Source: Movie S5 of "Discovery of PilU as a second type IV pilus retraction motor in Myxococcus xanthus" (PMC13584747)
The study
M. xanthus has two motility systems, A-motility (single-cell gliding) and S-motility (powered by type IV pili, surface filaments that extend and retract). The authors delete genes for pilus components and PilT-like ATPases and compare the behaviour of colonies and single cells, with and without added calcium.

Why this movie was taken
It is the parent-strain (DK1217, aglQ1) recording for the condition without calcium. This strain lacks A-motility but keeps the S-motility system. Cells were spotted on a 0.5% agar pad in 0.5% CTT medium without CaCl2 (the companion movie has 2 mM CaCl2) and incubated at 33 °C for 1 h before imaging. Single panel, greyscale transmitted light, 60x objective, no fluorescent marker; the dark rods are bacteria. One frame every 16 s for a stated 30 min (the file has 108 frames, which is nearer 29 min). No clock is printed. Scale bar 20 µm.

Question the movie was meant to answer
Without added calcium, do cells lacking A-motility change position on the agar over the recording, and if so how many and in what way?

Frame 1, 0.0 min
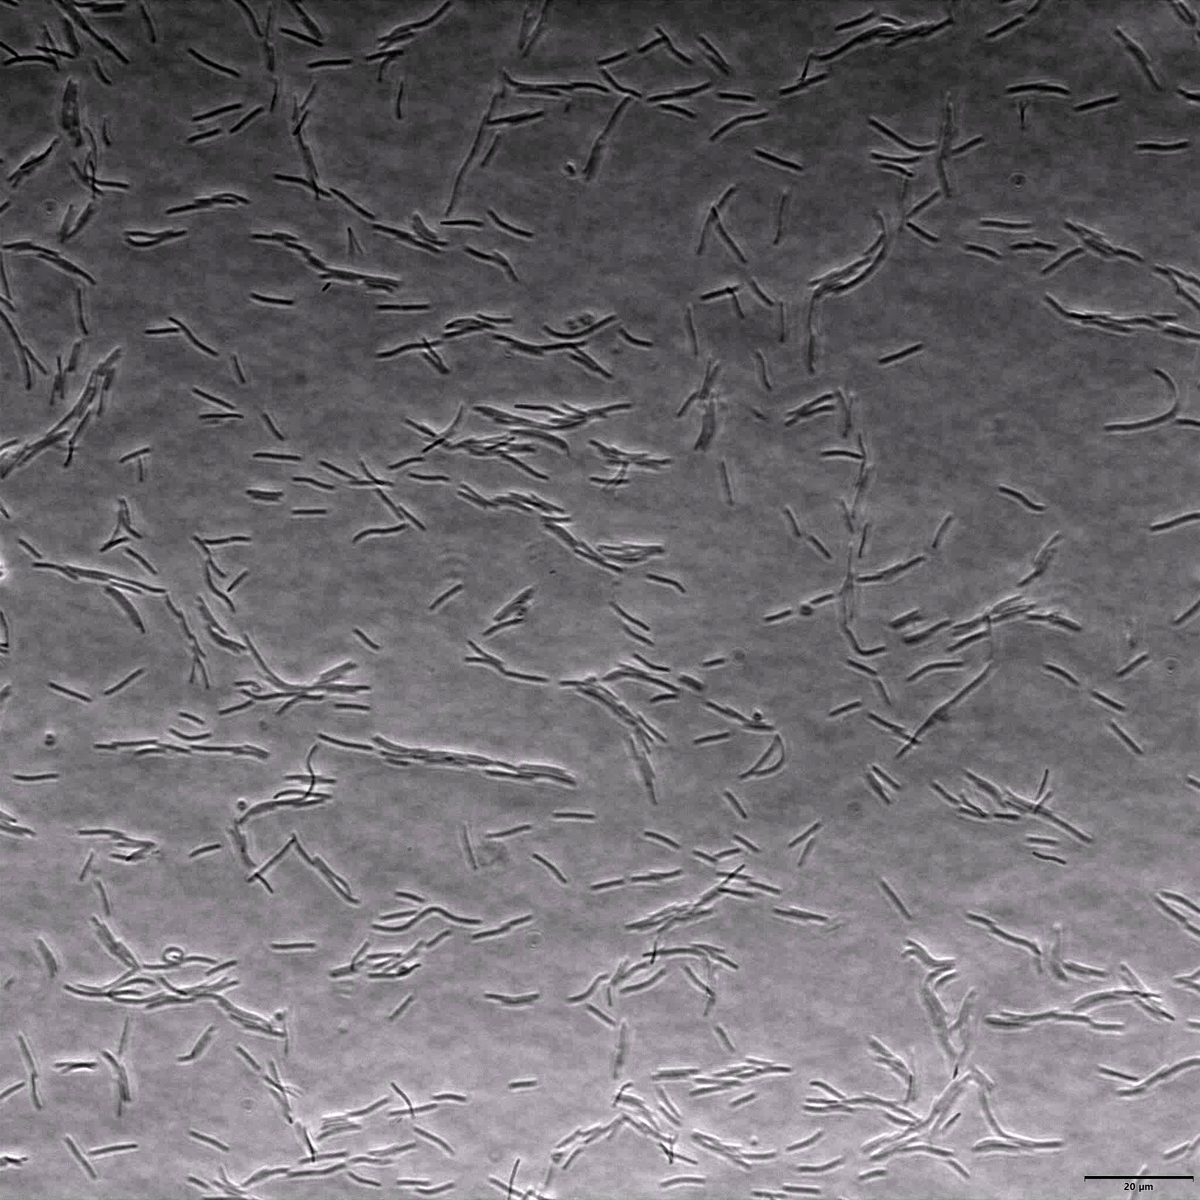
Each dark rod is a *Myxococcus xanthus* cell, roughly 6 to 9 µm long, lying on soft agar. In this species, S-motility is known to work by PilB-driven extension of type IV pili from the leading pole. The pili stick to the substrate or to exopolysaccharide on neighbouring cells, and PilT-driven retraction then pulls the cell forward. Cells can reverse by switching which pole is active. The other engine, gliding, needs the AglRQS motor and is disabled here by *aglQ1*, so sustained, self-driven travel along a cell's axis should come from pili. Pili are far too thin to see here, so their activity must be inferred from cell displacement. The experiment asks whether that machinery moves cells when no calcium has been added.

After an hour on the pad, the population is sparse and mixed. Many cells lie alone, while others form small side-by-side rafts and branching, end-to-end strings, with no common heading. Contact should favour S-motility, since neighbours can supply exopolysaccharide, so the groups are plausible places for movement. The strings could reflect earlier movement, adhesion, recent division or simply how the drop dried. A few sharply bent cells show that the rods are flexible. One frame cannot show who is moving; it sets the starting positions.

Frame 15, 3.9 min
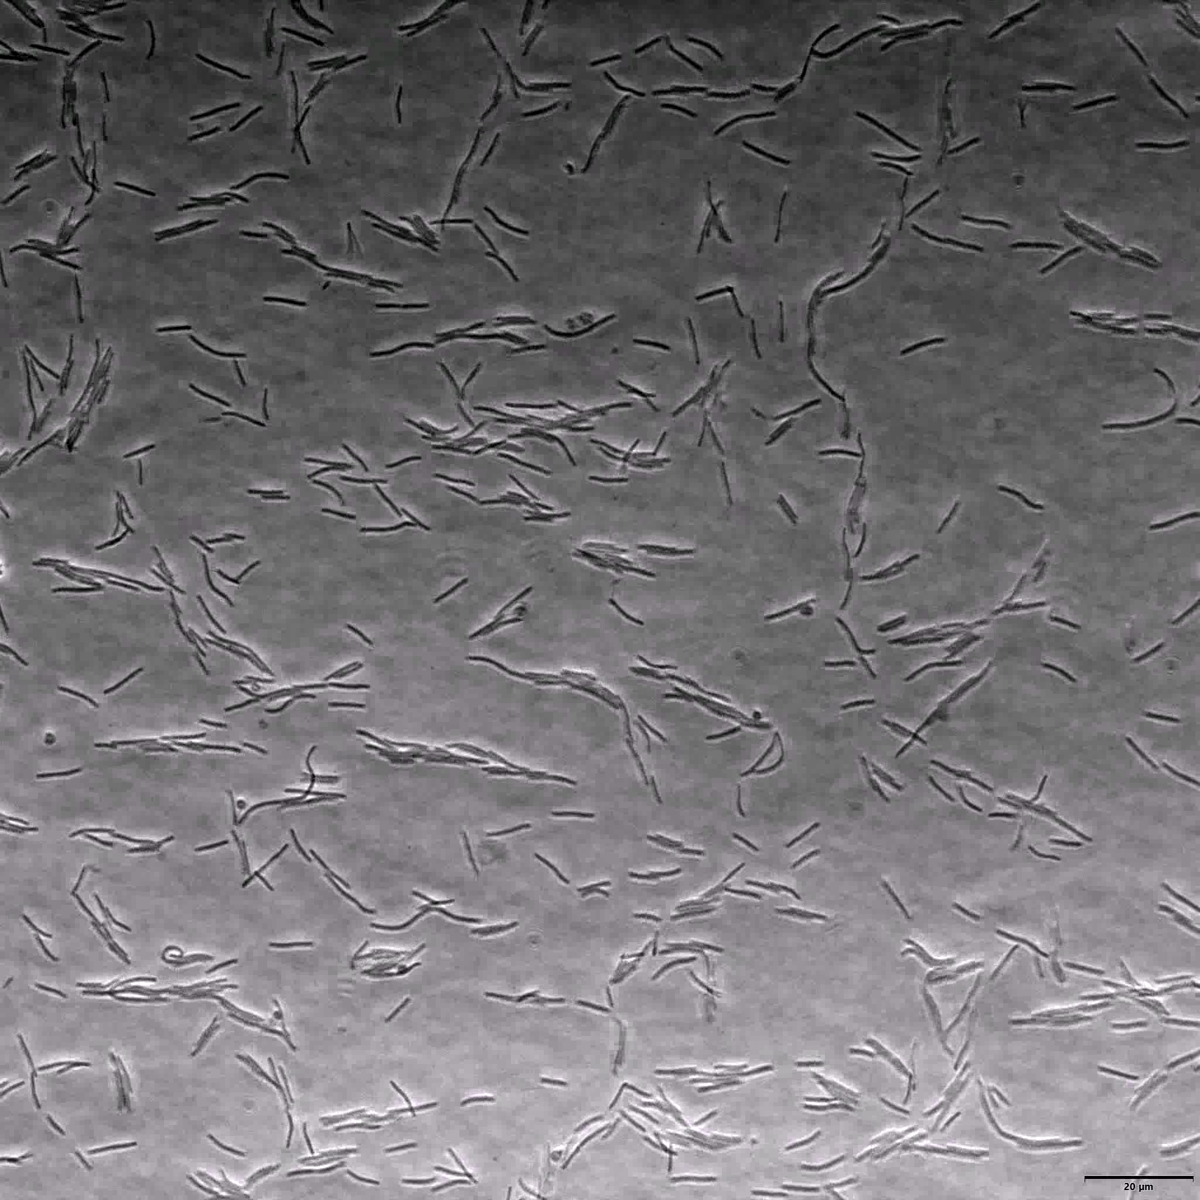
Cells without A-motility are moving with no calcium added, and S-motility is the likely engine. Within four minutes many have shifted by several micrometres to about a cell length, too much for growth at this species' hours-long doubling time. Nearby cells stay put, including the hooked cell, the looped cell and several singles, so drift or flow of the whole field cannot explain it.

Groups rearrange clearly. In the long string right of centre, cells close a gap to form a continuous chain. Lower down, a new diagonal bridge joins two clusters by about 3.4 min, while a raft near the middle splits in two. Pili probably attach to neighbouring cells or their exopolysaccharide and pull cells along one another, remaking contacts, although some cells may be pushed or dragged. Separate cells move too: of those that can be followed through, over half cover more than 2 µm along their own axes. One short cell lying alone above the groups on the left advances about 5 µm by 2.2 min and is back by 3.9 min, so a lone cell can both travel and reverse. There is no shared heading, and the population spreads little.

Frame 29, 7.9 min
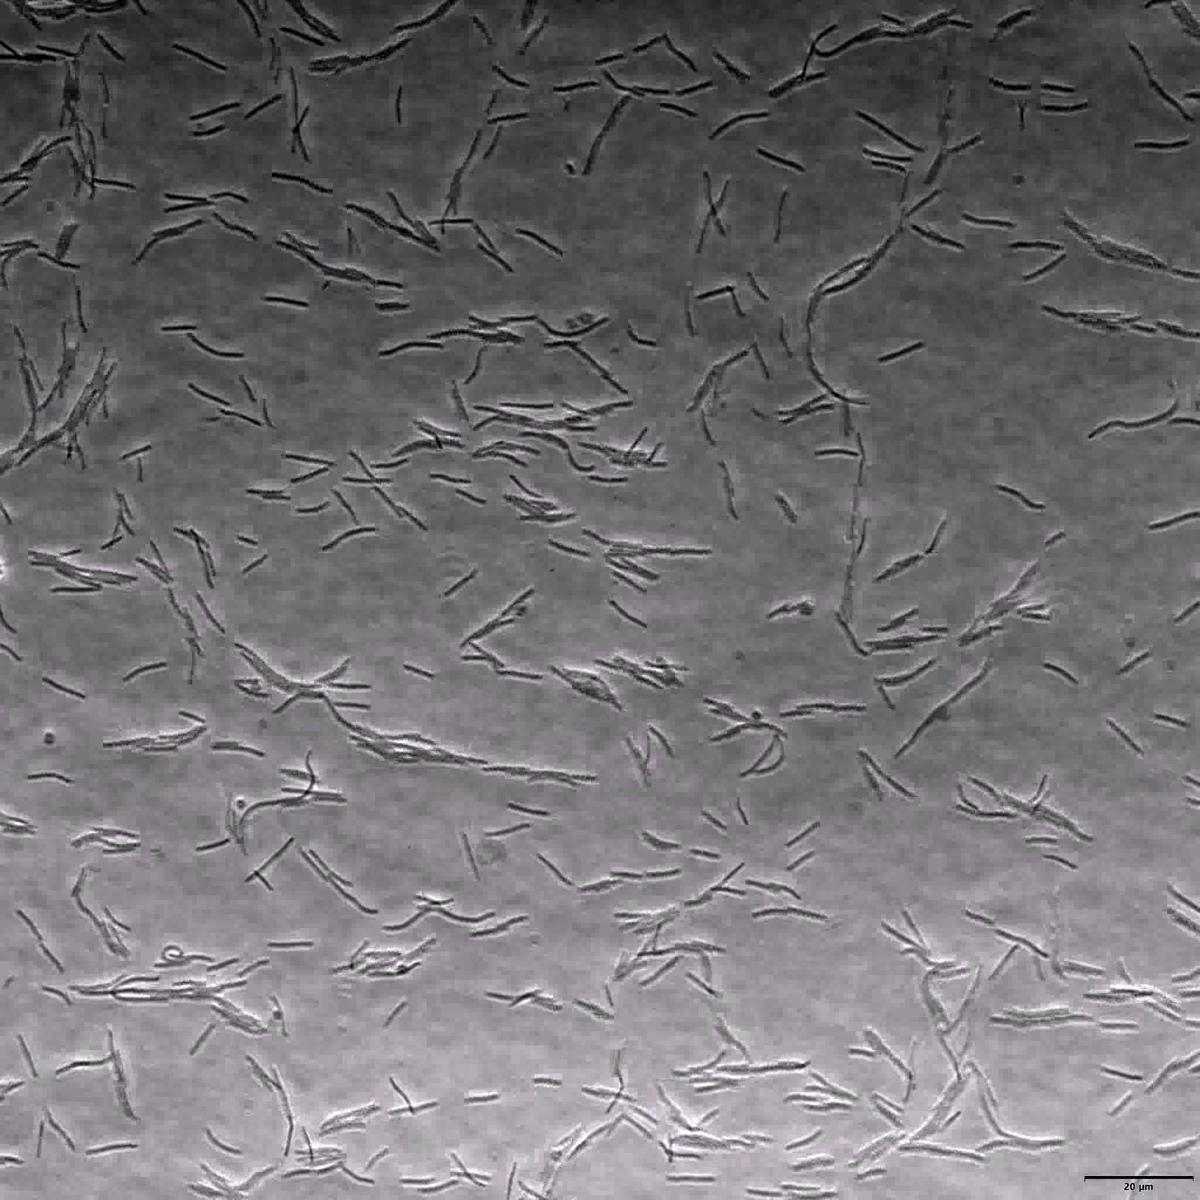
Without added calcium, S-motility is probably continuing to remake the groups: contacts form and break within minutes. The elongated raft left of centre lengthens at both ends, and by about 7 to 8 min its near end meets the branched cluster above it. Cells in one raft therefore shift in opposite directions, as expected if each has its own active pole, though neighbours may also push or drag one another. The string to its right briefly links with the adjacent raft at about 6 min, then breaks into separate pieces by 7.9 min, so adhesion between cells is reversible.

The lone short cell above these groups strengthens the case that lone cells can move. It advances steadily along its own axis, mostly after 5.3 min, covering roughly 13 µm, about two body lengths. Its pili may grip the agar, deposited exopolysaccharide or a cell ahead. The hooked cell keeps its place, but its bend opens from about 5 min, so it is not inert. The looped cell and several singles still barely move, so activity remains uneven.

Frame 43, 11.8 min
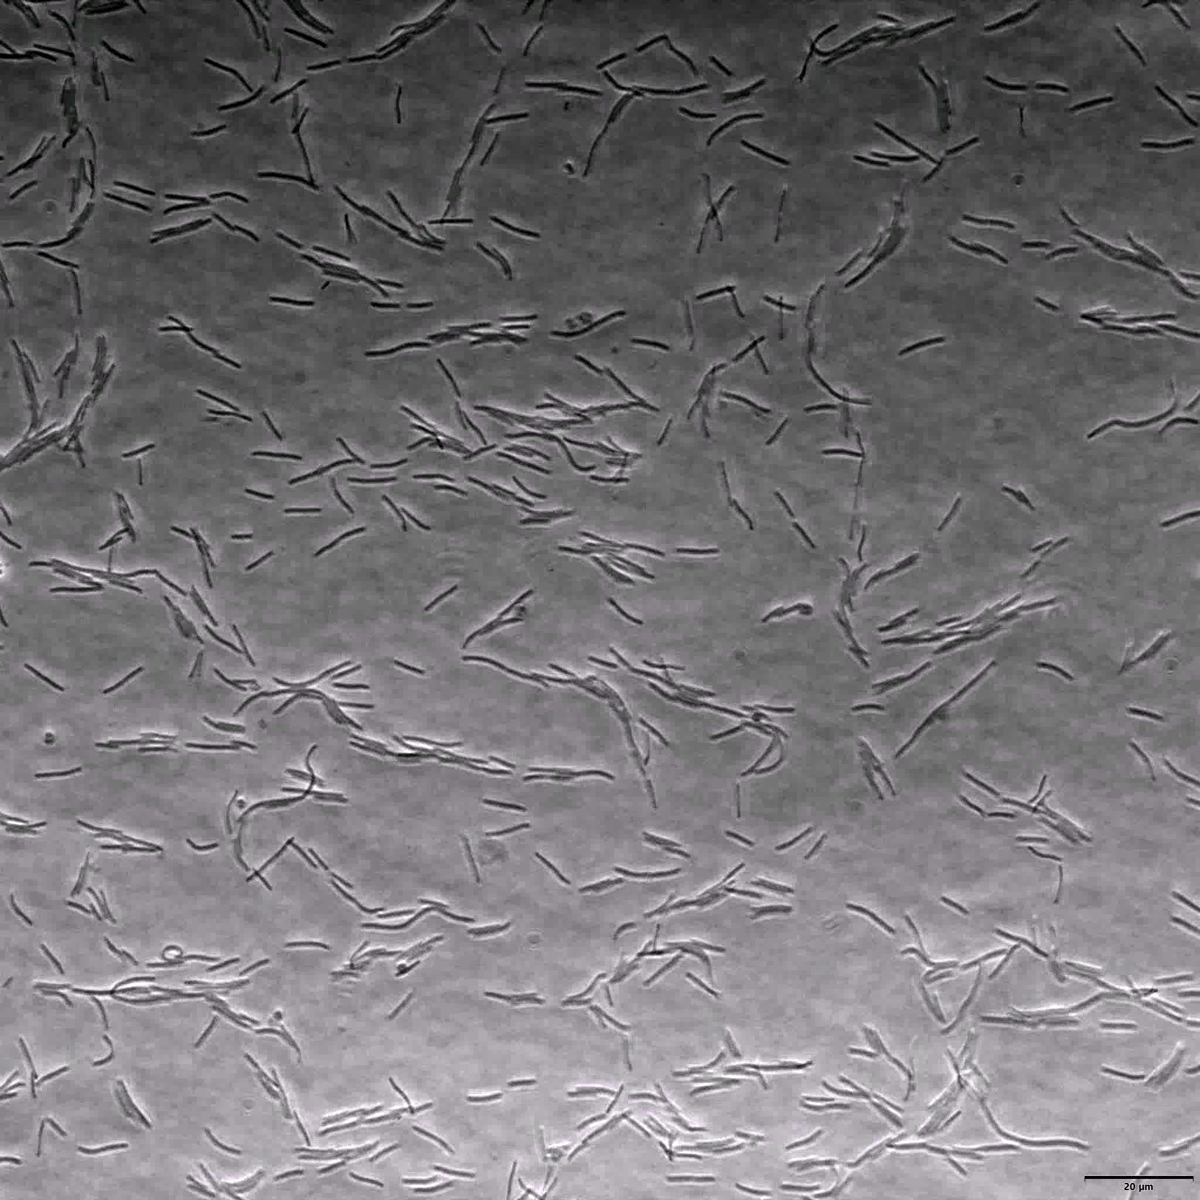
S-motility most likely keeps rerouting the groups without added calcium, with new links forming while old ones break. On the left, cells of the diagonal string close the gap to the branched cluster by about 8.4 min. The neighbouring raft is already tied to the cluster's other side, so string, cluster and raft make one nearly continuous file until about 10 min. By 10.9 min the string has withdrawn from the cluster, and a narrow gap opens in the raft's file below it by 11.5 min. In the centre, cells from two rafts string out: one file trails off below, and another reaches the cluster beside the looped cell. The long string right of centre loses its continuity, opening gaps in its upper part.

Such file-following would fit pili pulling on exopolysaccharide on neighbours or left behind, though neither is visible here. The lone short cell rests at the far end of its run from about 8.4 to 10.4 min, then heads back along the same line, as a cell would after switching its active pole. Many other separate cells move a few micrometres along their own axes in both directions, which argues against drift. The crossed pair, looped cell and core of the bracket-shaped group hold position.

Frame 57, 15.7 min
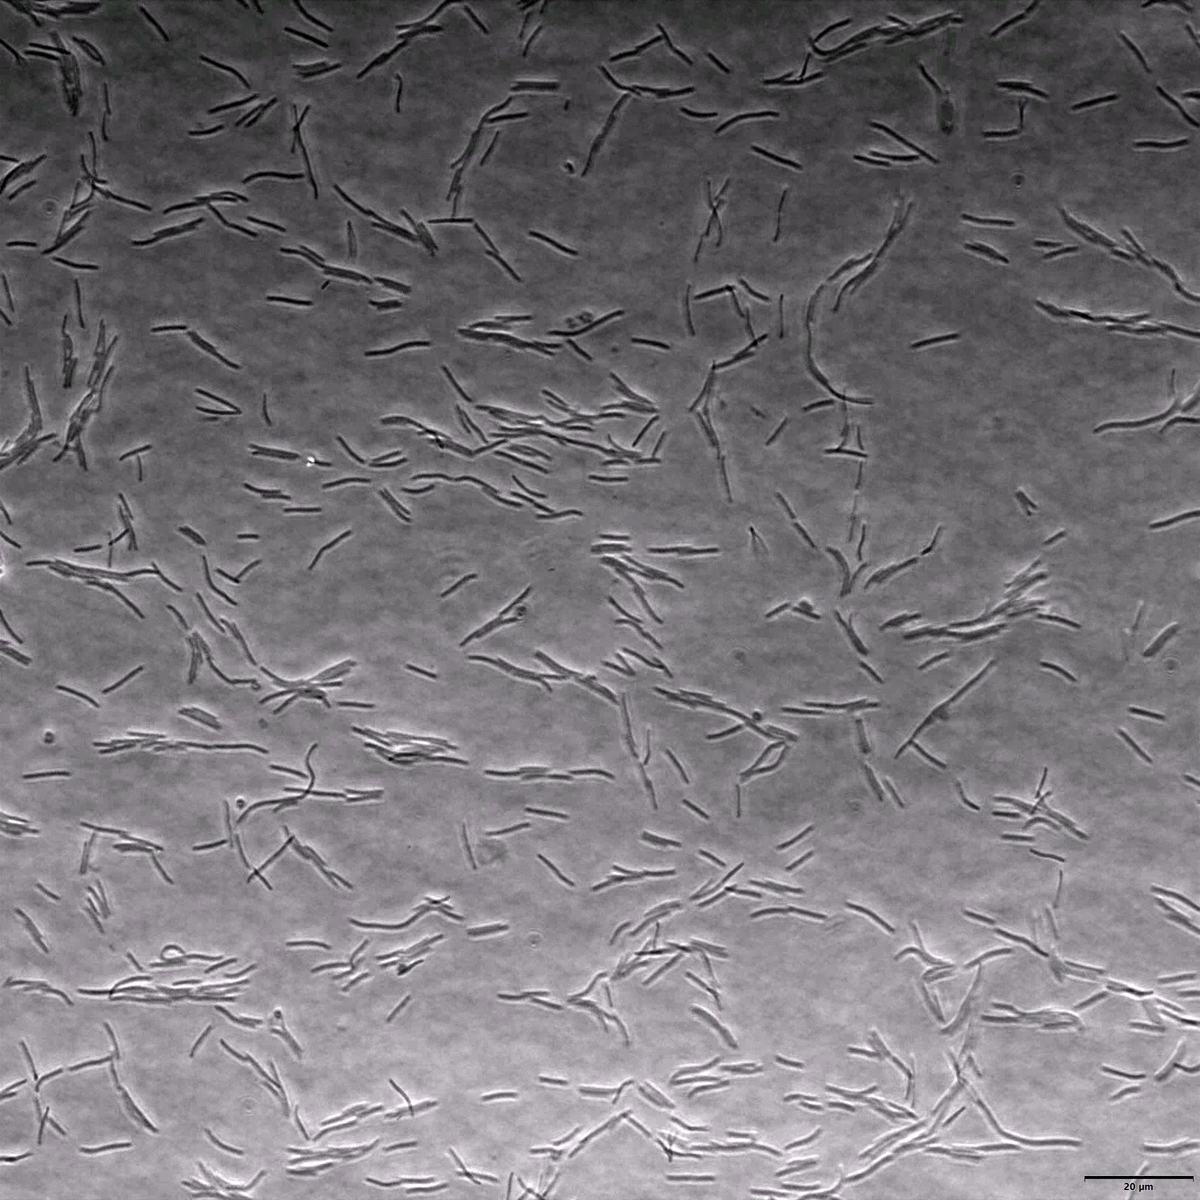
Without added calcium, S-motility probably keeps tying groups together and pulling them apart, in both directions. Cells of the branched cluster on the left reconnect with the neighbouring raft by 12.3 min, part from it by 13.2 min, and the raft then draws in to a shorter, denser bundle. A raft above leaves one cell behind as its other members close up on the cells ahead. Right of centre, the upper part of the long string, which had opened gaps, becomes continuous again.

The best evidence for self-driven movement comes from lone cells. The short cell above the branched cluster runs back about 9 µm from its far turning point by 13.2 min, reverses, and returns to that same point by 15.1 min, which fits pili working first at one pole and then at the other. At the far left, a curved lone cell stays still until 13.2 min, then straightens; within one frame its leading end crosses roughly 5 µm to touch a resting neighbour, and by 14 to 14.6 min it has slid alongside. A pilus that had caught the neighbour could do this, although release from a sticking point is possible. The looped cell and the crossed pair remain in place.

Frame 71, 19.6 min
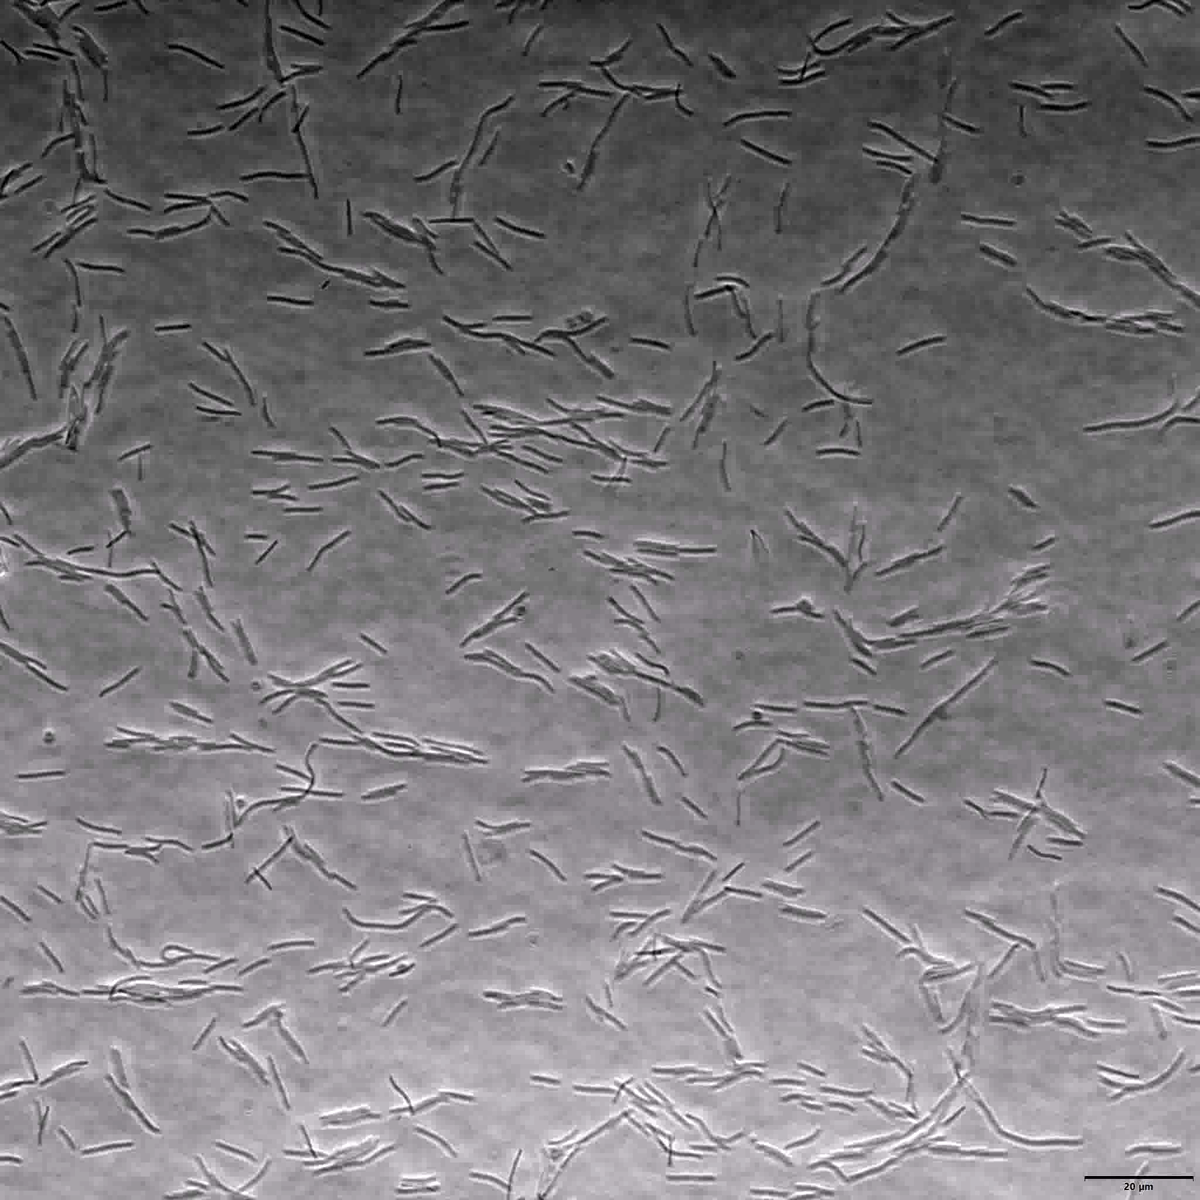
Without added calcium, S-motility probably keeps moving cells between groups, and one raft now switches partners in under a minute. Its members reach the string ahead by about 17.1 min, then part from it by 17.7 min as cells at the other end meet the branched cluster, a link that persists. Opposing pulls from pili at different poles could explain this, as could reversals. Meanwhile, the diagonal string on the far side of that cluster withdraws, and in the centre the long file breaks up as cells of the neighbouring raft shift back toward it. The long string right of centre gains a file at its upper end but comes apart below.

The lone short cell above the raft rests at its far turning point until about 17 min, then travels back roughly 10 µm along the line it came by. It has now run out and back twice without leaving that line, which supports self-propulsion without contact and repeated switching of the active pole, although a trail of exopolysaccharide might also be guiding it. The looped cell and crossed pair stay put, so movement remains uneven and mostly local.

